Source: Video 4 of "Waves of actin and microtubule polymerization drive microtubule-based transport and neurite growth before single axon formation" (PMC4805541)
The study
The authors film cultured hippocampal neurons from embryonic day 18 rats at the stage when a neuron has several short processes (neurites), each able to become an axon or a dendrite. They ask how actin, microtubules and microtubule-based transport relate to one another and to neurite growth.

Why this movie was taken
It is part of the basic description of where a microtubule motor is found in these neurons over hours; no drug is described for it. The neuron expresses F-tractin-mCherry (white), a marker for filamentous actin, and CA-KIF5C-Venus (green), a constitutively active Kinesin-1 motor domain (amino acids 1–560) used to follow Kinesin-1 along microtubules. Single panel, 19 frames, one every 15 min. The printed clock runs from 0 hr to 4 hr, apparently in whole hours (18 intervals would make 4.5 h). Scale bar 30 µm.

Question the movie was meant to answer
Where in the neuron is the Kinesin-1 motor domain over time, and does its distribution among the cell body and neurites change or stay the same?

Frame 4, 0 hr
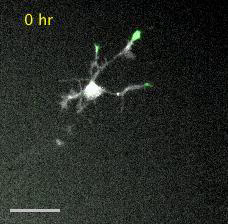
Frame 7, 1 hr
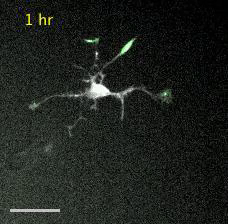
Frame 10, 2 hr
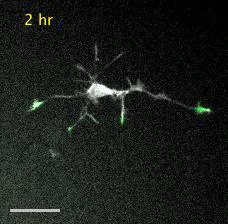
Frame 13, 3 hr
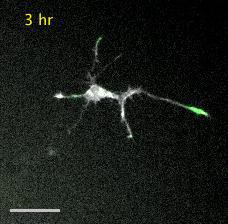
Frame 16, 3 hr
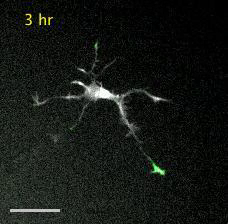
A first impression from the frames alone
Motor pools withdraw from several neurites in the same interval while one neurite is spared. Seen: from frame 8 to 9 the front-runner's pool reaches the neurite base and its neighbour's pool also moves inward; both are gone by frame 10. From frame 11 to 12 the pool across the cell body reaches the base, the side-branch pool drops to mid-shaft and the lower process empties. Both times the broad process keeps a distal pool. Inference: local microtubule loss in each neurite would not need to coincide, so the neuron may have cell-wide episodes of inward microtubule movement or contraction, with the leading neurite protected. The notes treated these as separate losses. There are only two episodes and sampling is coarse, so coincidence is possible.

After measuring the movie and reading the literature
Motor pools sometimes leave several neurites together
In one young neuron, motor-protein pools in several processes slipped inward or vanished in the same quarter hour on two occasions, but shared inward steps were no more frequent than shuffling predicts, in a test too weak to exclude moderate coordination, and the "spared" leader lost its own pool within the hour.

The tests that would decide this - faster imaging of many neurons with motor, microtubules and a signal reporter, and dynein or myosin II inhibition - cannot be run on these files. The one that could, coincidence against shuffling in a single neuron, went against the proposal but is weak.

A young hippocampal neuron keeps shifting its active Kinesin-1 among neurites. The first reader saw two moments when several neurites lost motor together while a leader kept its pool, and proposed cell-wide inward episodes with the leader protected.

The movements are largely real. In the first, 2 of 4 pools move in: the former front-runner's slides from 54 to 14 um over frames 3-9, its neighbour's from 33 to 23 um in the last step, and both are absent at frame 10. In the second, 3 of 4 do: left 26 to 17 um, side branch 22 to 17 um, lower process emptied. But the front-runner's withdrawal began over an hour earlier, and the left one an interval earlier. Two neurites, not one, kept pools in the first episode. The leader itself withdrew from 75 to 50 um by frame 14 and had no pool at 15. The neighbour also brightened threefold, so refilling is possible (inference).

Two or more inward moves occur in 8 of 18 intervals, against 8.0 expected; pairs number 12 against 13.4. Moderate synchrony would be detected only 17% of the time. In Video 5, one neuron, two neurites empty at 75-90 min while the right one stays filled; other losses are mostly separate and correlations are not significant.

The source paper describes switching via the cell body. Its four-neurite plot shows three traces falling together at about 105-120 min, after an earlier drop that spared the second-brightest neurite. Other motor figures follow single neurites.

The nearest paper, PMC13538037, reports coordinated neurite retraction with somatic actin waves and regrowth of one neurite. PMC9635826 links Kinesin-1 exit to retrograde microtubule flow. PMC9635824 finds equal flow in neurites with and without the motor before axon formation. What would be new is joint inward movement of motor pools, which is not established here.

I judge staggered, largely independent fluctuations most likely (about 55%), with a soma-initiated contraction phase the serious rival (about 30%): perisomatic actin is high at frame 9 but not at 12, and is high again at frames 17-19 without any pool withdrawing. Cause and mechanism are untested.

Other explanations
1) Soma-initiated retraction phase (actin wave and myosin II; PMC13538037): about 30%. FOR: perisomatic actin area is 507 px at frame 9, against 231-398 px in other frames up to 16, and pools appear in E and F at frame 10; in Video 5 an actin wave forms at the base of the upper-left neurite as it shortens. AGAINST: supports 1 of 2 episodes only (316 px at frame 12); area is again 416-492 px at frames 17-19, when the only tracked pool, E, advances; F empties without shortening; no clear perisomatic peak in Video 5.
2) Cell-wide withdrawal with a protected leader (for example Ca2+/RhoA): about 5%. FOR: C advances in both episodes. AGAINST: D is also kept in episode 1, C withdraws from frame 12, no reporter.
3) Hand-over at a shared base: A reaches the base as B brightens 3x, so B's inward shift may be outward refilling. About 40% for that one event, compatible with the readings above; untestable at 15 min.
4) Artefact of focus, bleaching or colour display: about 5%. Cannot explain the continuous tracks of A and D; could exaggerate the loss in F.
The remaining 5% is left to unlisted causes.

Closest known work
PMC13538037 (opened in passages; Nature 2026), nearest: coordinated extension-retraction oscillations in unpolarized neurons; a somatic actin wave accompanies neurite retraction, then one wave-receiving neurite grows; extending neurites are enriched in a KIF5C construct. Left as new: only whether motor pools in several neurites move in together, which this movie does not establish.
PMC9635826 (opened): Kinesin-1 exit correlates with retrograde microtubule flow; local Rac1 activation gives outward flow in one neurite and simultaneous retrograde flow in all others. Same mechanism as proposed; differs: induced, and the authors say flow (~0.1 um/min) is too slow to explain complete loss by itself.
PMC9635824 (opened in passages): retrograde flow drives microtubule density cycles; before axon formation flow is indistinguishable in neurites with and without caKIF5C, against protection of the leader by slower flow.
PMC5484694 (opened in passages): neurotrophin on an axon causes Ca2+ waves and retraction of most minor neurites; stage 3, stimulated.
PMC3911915, PMC5741660 (abstracts only): simultaneous withdrawal of sibling branches in competitive outgrowth; transient growth-cone retraction with actin waves, needing myosin II.
PMC4805541 (opened in passages): source paper.

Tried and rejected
Automatic tip lengths by angular sector failed because thin shafts break; tips were judged from contour overlays. A strict green threshold cropped at row 30 missed the frame-3 pool; a lower, uncropped one recovered it. Thresholds of 3, 4, 5 and 8 um and onset-only counting all gave no excess coincidence. Perisomatic actin in Video 5 showed no clear peak at the joint loss. The hand-assigned pool table is the weakest step.

